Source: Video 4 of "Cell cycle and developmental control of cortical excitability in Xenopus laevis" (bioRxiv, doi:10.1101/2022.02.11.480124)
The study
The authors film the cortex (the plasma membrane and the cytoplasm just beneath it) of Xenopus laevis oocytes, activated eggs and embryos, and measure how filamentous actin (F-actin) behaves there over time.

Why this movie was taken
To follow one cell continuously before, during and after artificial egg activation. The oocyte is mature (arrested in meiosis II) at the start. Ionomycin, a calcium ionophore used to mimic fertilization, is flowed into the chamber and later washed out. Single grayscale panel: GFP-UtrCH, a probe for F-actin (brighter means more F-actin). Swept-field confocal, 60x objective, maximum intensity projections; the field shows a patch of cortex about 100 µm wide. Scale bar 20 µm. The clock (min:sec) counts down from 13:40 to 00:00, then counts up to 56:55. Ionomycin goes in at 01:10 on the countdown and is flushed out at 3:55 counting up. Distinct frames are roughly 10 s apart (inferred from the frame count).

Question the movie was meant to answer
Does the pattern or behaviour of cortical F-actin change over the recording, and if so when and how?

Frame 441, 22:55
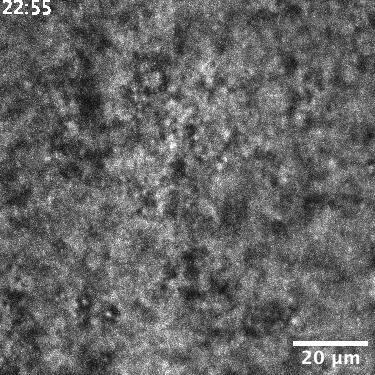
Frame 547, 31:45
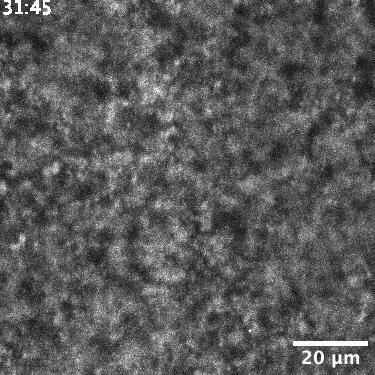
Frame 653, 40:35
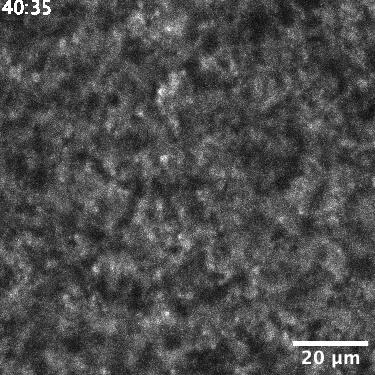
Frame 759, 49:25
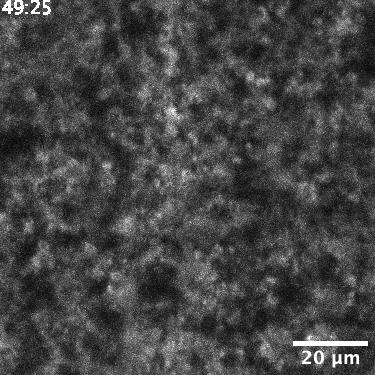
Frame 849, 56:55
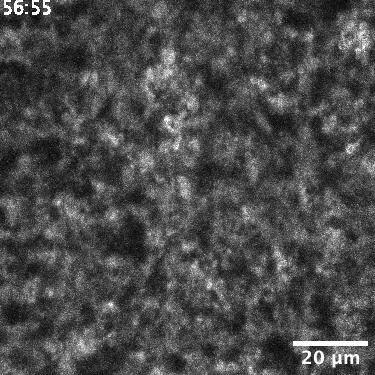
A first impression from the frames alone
The F-actin rhythm slows and its pattern coarsens within one activated cell. Notes measure a GFP-UtrCH cycle of about 51-52 s until about 31 min, about 60 s at 40 min and 70-80 s at the end, while gaps widen to 5-12 µm. The contact sheets agree: fine texture at 24:35-32:35, broad dark gaps from 44:45. Bleaching should not lengthen a period. Other frog embryos show wave period rising through interphase (PMC10918254). Inference: delayed inhibition or disassembly acts later and farther as interphase proceeds, so the cortex may report cell-cycle progress. Loss of available probe or slow cooling could also change timing.

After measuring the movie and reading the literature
Actin waves slow and slightly widen after activation
In one activated frog egg the surface actin waves slow from about 50 to 70 seconds per cycle between 30 and 55 minutes and their patches become a fifth to a third wider; the paper already plots the slowing from this same cell, while the widening is unplotted and was clear in only 4 of 6 cells or embryos.

After activation, a frog egg's surface carries waves of actin assembly. The first reader claimed that in one cell these waves slow and coarsen between about 31 and 57 minutes. Both happen. Period holds at 50-51 s from 19 to 29 min, then climbs to 71 s by 53 min, in 4 of 4 quadrants. Patch half-width rises 21-32% depending on the estimator. A test for defocus came out negative: power rises at every scale, whereas blur lowers all. The gaps were overstated: with contrast removed they widen from 7.25 to 8.5-9.1 µm, and the median stays near 3 µm.

The slowing is already published. Figure 2B' plots it from this very cell, and the text describes it. Figure 3B' shows it in each interphase, Figure 4A' in cycloheximide, and PMC10918254 summarises it. My measurements agree: period rises in interphase in 6 of 6 cells or embryos.

What is left is patch size. The paper gives occupancy and wave area by developmental stage, not size through one interphase. Width rises with period in 4 of 6: this oocyte, the Video 6 oocyte after mitosis, and both Video 8 embryos, including 4 of 4 sub-boxes in cycloheximide. Counter-evidence is substantial. Before mitosis the Video 6 cell slows while its patches narrow slightly. The Video 5 zygote does the same, though its 4-8-cell stage widens. The Video 10 blastula stays flat after mitosis. In the main movie, widening begins before slowing. Size and period are thus loosely associated, with no common exponent (slopes -0.60 to 1.56). The low-magnification movies barely resolve patches.

On cause, this movie has no cell-cycle marker. Bleaching fits poorly because most dimming precedes the slowing. Recovery from ionomycin cannot be excluded here, although other cells slow after ordinary mitoses. Slowing in one cycloheximide embryo suggests rising cyclin is not required; that is inference. The proposed mechanism, inhibition acting later and farther, is untested without Rho or inhibitor imaging.

Verdict: observation confirmed, gap size overstated, main claim already plotted from this cell, spatial remainder modest and inconsistent between cells.

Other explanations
1. Bleaching or probe loss (10% for the period): brightness falls about 143 to 85 while the period is nearly flat, then only 85 to 68 while it slows; cycloheximide brightness is flat at 123-134 after 15 min. For: brightness does fall throughout this movie.
2. Contrast or noise: excluded for period and width; explains much of the fixed-threshold gap growth.
3. Defocus (5% for the widening): blur alone can raise width, but power rises at all scales and blur does not lengthen the period.
4. Recovery from ionomycin rather than interphase (15%): cannot be separated in this cell; other cells slow similarly after ordinary mitoses.
5. Cooling or phototoxicity (5%): no record; the period resets repeatedly in other cells.
6. Drift or repeated frames: 0-0.27 µm per frame after 15 min, no duplicates.

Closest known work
Nearest: the source preprint (opened): same cell, same slowing; left over is only patch size over time. PMC10918254 (opened): same group, nonfurrow wave period rises through interphase, resets mid-mitosis; no patch size. PMC9206115 (opened): raising RGA-3/4 lowers period and temporal width together in starfish; a dose effect, temporal not spatial. PMC8484676 (opened): model in which direction domains slowly enlarge; not patches, not interphase. PMC5636809, PMC3921120: abstracts only.

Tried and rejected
Power-spectrum peak: mostly 146 s slow drift. Peak-to-peak intervals: 83 to 104 s, biased by missed peaks, same direction. High-pass (9 frames) adds up to about 5 s late. Fixed-threshold gaps: contrast-confounded. Video 5 zygote after 26 min: widths near 18 µm, furrow in view, discarded. Video 10 oocyte panel looks and measures like the Video 6 cell, counted once. My periods exceed Figure 2B' by about 5 s and rise nearer 30 than 24 min; region or box size may differ. A common size-period exponent is rejected: slopes range from -0.60 to 1.56.

